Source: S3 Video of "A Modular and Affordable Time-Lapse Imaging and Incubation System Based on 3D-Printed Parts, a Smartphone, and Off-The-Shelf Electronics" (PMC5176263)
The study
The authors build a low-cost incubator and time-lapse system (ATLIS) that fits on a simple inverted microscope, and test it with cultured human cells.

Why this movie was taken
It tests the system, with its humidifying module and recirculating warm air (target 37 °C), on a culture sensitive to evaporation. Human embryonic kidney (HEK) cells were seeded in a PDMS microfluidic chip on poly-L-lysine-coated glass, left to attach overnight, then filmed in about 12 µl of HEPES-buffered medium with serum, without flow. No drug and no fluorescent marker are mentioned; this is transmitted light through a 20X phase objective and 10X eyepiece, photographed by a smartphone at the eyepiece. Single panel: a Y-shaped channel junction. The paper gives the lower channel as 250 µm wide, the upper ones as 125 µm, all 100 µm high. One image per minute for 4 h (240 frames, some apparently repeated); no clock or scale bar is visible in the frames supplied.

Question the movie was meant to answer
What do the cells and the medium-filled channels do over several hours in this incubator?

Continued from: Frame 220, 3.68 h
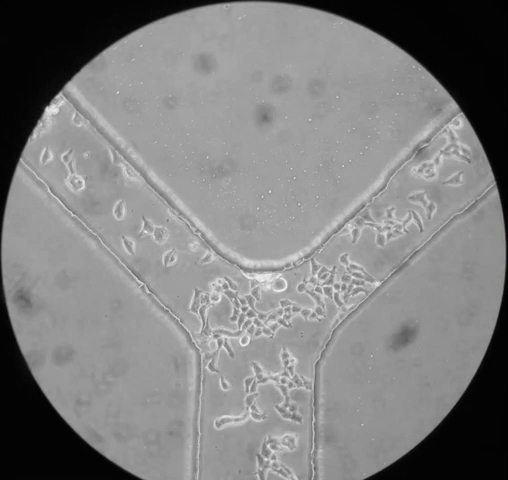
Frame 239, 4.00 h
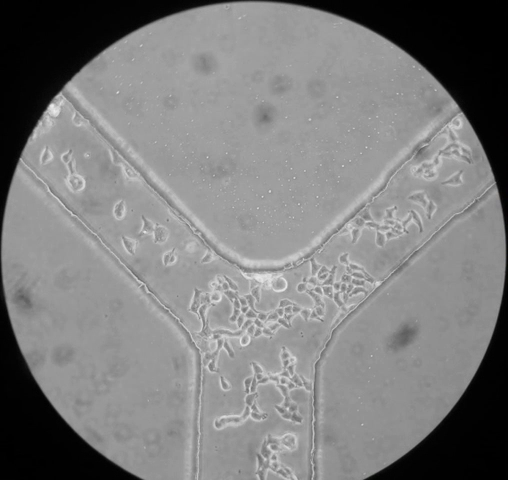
The cells are still attached, spreading and enlarged in number at four hours, so their division, adhesion and motility machinery remains active. Daughters in the network and the junction island stay packed beside each other with clear borders. The curved band in the lower channel stays flattened and anchored without bright fragments, as expected of living cells after division.

In the left arm, the slim cell near the outer wall broadens into a triangular foot by about 3.83 h and keeps it, probably through actin-driven protrusion and new adhesions. In the lower channel, the teardrop cell now has its longest process, so its point looks more like a growing foothold than a retracting tether. The out-of-focus body near the inner wall keeps drifting slowly outward above the glass. The outer clump shifts inward and back, consistent with weak, reversible fluid movement or a loose tether.

The channels remain filled and the cells show no collective shrinkage or detachment. Severe drying is therefore unlikely over these four hours, but a modest rise in osmolarity cannot be excluded.

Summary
HEK cells live here as a sparse adherent culture in unpumped medium, and they divide in it. Four divisions are clear or very likely: in the upper island of the lower channel (two daughters by 0.10 h), the outer right-arm cluster (2.15 to 2.3 h), the left part of the network (2.33 to 2.49 h) and the island where the right arm meets the junction (2.6 to 2.77 h). A fifth, in the lower channel (3.2 to 3.4 h), is likely: two units appear, one swells and retracts a bleb, and both flatten into a band by about 3.55 h. The island and lower-channel cells stay round for about 75 minutes, then separate within about ten. Spread cells meanwhile rework their edges but travel little, probably as actin-driven protrusion balances myosin-driven contraction. A right-arm cluster reaches a spindle cell by about 1 h and keeps the link. The branching network persists. A loose clump visits the outer left arm from 1.10 h, settles from 1.36 h, leaves by 1.93 h, and similar material returns late, probably moved by weak fluid currents.

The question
The movie answers the question partly. The channels stay filled: no air front crosses any arm between 0.00 and 4.00 h. The cells stay mostly attached, keep the same network and complete mitosis in several places, with no collective shrinkage or rounding; the frames at 0.20, 2.39, 2.57, 2.81 and 4.00 h show this best. Severe drying is therefore unlikely, and conditions allow division through the third hour and probably into the fourth. The movie cannot show that evaporation was negligible, because reservoirs could have replaced lost water and a modest osmolarity rise might not alter cell outlines. It includes no unhumidified control and measures neither temperature nor osmolarity, so it cannot credit the humidifier. Five divisions do not prove a normal growth rate.

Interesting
1. The cells wait long in mitosis. Two stay round for about 75 minutes before dividing, and in the same study's six-well culture one rounded HEK cell also waited at least 70 minutes, so the chip alone is probably not the cause. The cell line, light exposure or a slightly cool stage could be. My confidence in the times is fair, but rounding does not mark the start of mitosis exactly. H2B-GFP imaging with temperature logging would test it.

2. Division may be near its usual rate. Adherent HEK293 cells in serum doubled in about 43 hours in one study [PMC9485887]; roughly a hundred cells, counted only by eye, would then give about six divisions in four hours, close to the five seen. Faster growth would predict more, and crowded islands may hide some. Confidence is low; counting labelled nuclei over a day would settle it.

3. The clump moves in and out without pumping, often from one minute to the next. Weak currents from warming, reservoir levels or evaporation could carry it, and would also mix nutrients and secreted signals. A loose tether remains possible, so confidence is moderate. Tracer beads with levelled reservoirs would distinguish these.

